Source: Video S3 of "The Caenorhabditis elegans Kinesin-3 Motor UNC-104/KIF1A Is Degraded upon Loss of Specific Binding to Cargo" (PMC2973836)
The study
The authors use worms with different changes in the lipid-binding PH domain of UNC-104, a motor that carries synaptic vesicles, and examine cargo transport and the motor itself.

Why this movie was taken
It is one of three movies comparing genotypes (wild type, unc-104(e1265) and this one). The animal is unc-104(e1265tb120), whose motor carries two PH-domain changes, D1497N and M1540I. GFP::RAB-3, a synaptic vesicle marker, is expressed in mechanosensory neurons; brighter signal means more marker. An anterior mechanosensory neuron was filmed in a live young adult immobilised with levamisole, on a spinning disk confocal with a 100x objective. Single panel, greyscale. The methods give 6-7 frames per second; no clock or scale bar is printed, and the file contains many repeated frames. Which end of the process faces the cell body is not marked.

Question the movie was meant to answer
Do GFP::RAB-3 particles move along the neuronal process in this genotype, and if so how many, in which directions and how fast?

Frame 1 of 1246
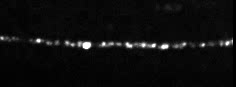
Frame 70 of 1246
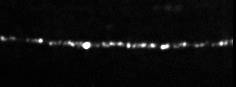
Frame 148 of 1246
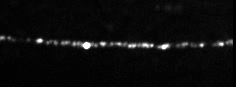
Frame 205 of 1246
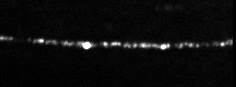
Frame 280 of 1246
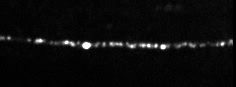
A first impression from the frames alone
A hidden third holding site keeps its place while its cargo reshuffles. Frames: in most close-ups from frame 1 to about 1070, a bright punctum or the brightest part of a group lies at nearly the same place, within roughly a quarter of a width of the largest body by eye. Puncta on either side change their number and spacing. It is a lone round punctum at about 819-1032 and part of a broad group at other times. After about 1100 the brightest part lies slightly nearer the largest body. The notes treated this row as shifting cargo and doubted that sites last. Inference: a fixed feature such as a microtubule end, a small organelle or a release-site-like patch may repeatedly capture vesicles, or one long-lived vesicle group may stay there and be masked by traffic. Chance crowding should not favour one place for so long.

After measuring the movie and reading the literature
A fixed vesicle spot hidden in axon traffic
In one worm nerve process, a bright spot of synaptic-vesicle marker keeps its place for almost the whole movie while neighbouring cargo rearranges; it is one of six such steady spots in this axon, a kind of feature the paper's own kymographs already show.

What cannot be settled comes first. Whether the same vesicles stay at this place, or are replaced, needs photobleaching; what holds them needs a second label. Neither exists here, so the cause is untested.

What is seen is one site in one axon. In the crowded row between the two large bodies, the straightened time-position plot has a continuous line at x=143 px. A peak sits within one pixel of it in 90% of 390 frames, against at most 68% in a block-shifted null, and appears in 15 of 15 epochs. It holds when drift is estimated without this region. When overlapping neighbours are unmixed, the site keeps more than half its median signal in 390 of 390 frames, while nearby places empty at times. The first reader's observation is confirmed.

It is less perfect than a line suggests. It is not the brightest place in 2 of 15 epochs. Its contrast nearly vanishes in 10 of 390 frames, and after the dim interval it is dimmer and within one pixel in only 6 of 12 frames, though within two in all 12. Its peak pixel is saturated in 77% of frames.

It is not a special third site. Six places in this axon pass the same threshold, as do one in the wild-type movie and eleven in unc-104(e1265). One movie per genotype does not allow a comparison.

A long-lived cluster masked by traffic is the simpler reading, at about 70%, because the signal never empties and varies less than at transient places. Capture or exchange remains at about 20%. The spot brightened 14% after a mover arrived near frame 820. That mover went on, but slowed just beyond the site. A systematic search found no track keeping one speed across the site, against five at a control place, but also none at another crowded place, so the test cannot separate trapping from poor detection.

The source paper already marks stationary particles in Fig 4E, and its tb120 panel has full-length vertical lines. Methods define stationary particles. The other figures viewed show still images or other assays. A review describes vesicles spread along processes, often at actin-rich regions, citing Sood et al. 2018, which I could not open. GFP::RAB-3 pausing at microtubule ends is published for another neuron.

Conclusion: a real, ordinary steady spot, of a kind the paper plots; only the measurement of its persistence is added.

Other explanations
(a) A fixed feature that captures and releases vesicles, or steady exchange at an always-filled site: about 0.2. For: intensity wandering, the 14% rise, slowing beyond the site, and 0 same-speed through-tracks at the site. Against: never empty in 390 of 390 frames; crowding and detection failure could equally produce 0 through-tracks, as at x=128. A fixed feature holding one stable cluster cannot be separated from the best explanation. (b) A static non-vesicle object or a swelling of the process: about 0.09; a single GFP channel cannot exclude it; no positive evidence. (c) Chance crowding or alignment artefact: about 0.01, by block-shift nulls, drift estimated without the site, and unmixing.

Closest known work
Nearest opened: PMC2973836 (source; text passages and figures): same marker, neurons and genotype, stationary particles in kymographs; what is left as new is only the persistence measurement of one site. PMC6823667 (review, passages opened): synaptic vesicles distribute along the whole process, often at actin-rich regions; stationary cargo obstructs moving cargo and may be a reservoir; cites Sood et al. 2018. PMC7873188 (passages opened): GFP::RAB-3 pausing at microtubule ends in DA9 motor neurons of levamisole-treated young adults; differs in neuron, in having microtubule ends characterised, and in concerning individual pauses. PMC13083050 (Sood et al. 2018, Traffic): tried, not in the open collection; known only through the review, probably the nearest primary study.

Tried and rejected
Chance alignment: rejected by block-shifted nulls. Alignment bias: rejected with drift estimated without the site. Neighbour blur as the reason the site never empties: rejected by unmixing at three spot widths. Uniqueness of the third site: rejected, six sites. My earlier claim that movers cross freely: withdrawn; 1 hand-traced crossing with slowing beyond, and 0 same-speed crossings in a systematic search. Genotype effect on site number: not claimed, one movie each. Not possible here: turnover by photobleaching, and co-imaging of microtubule ends, actin, active zones or lysosomes.

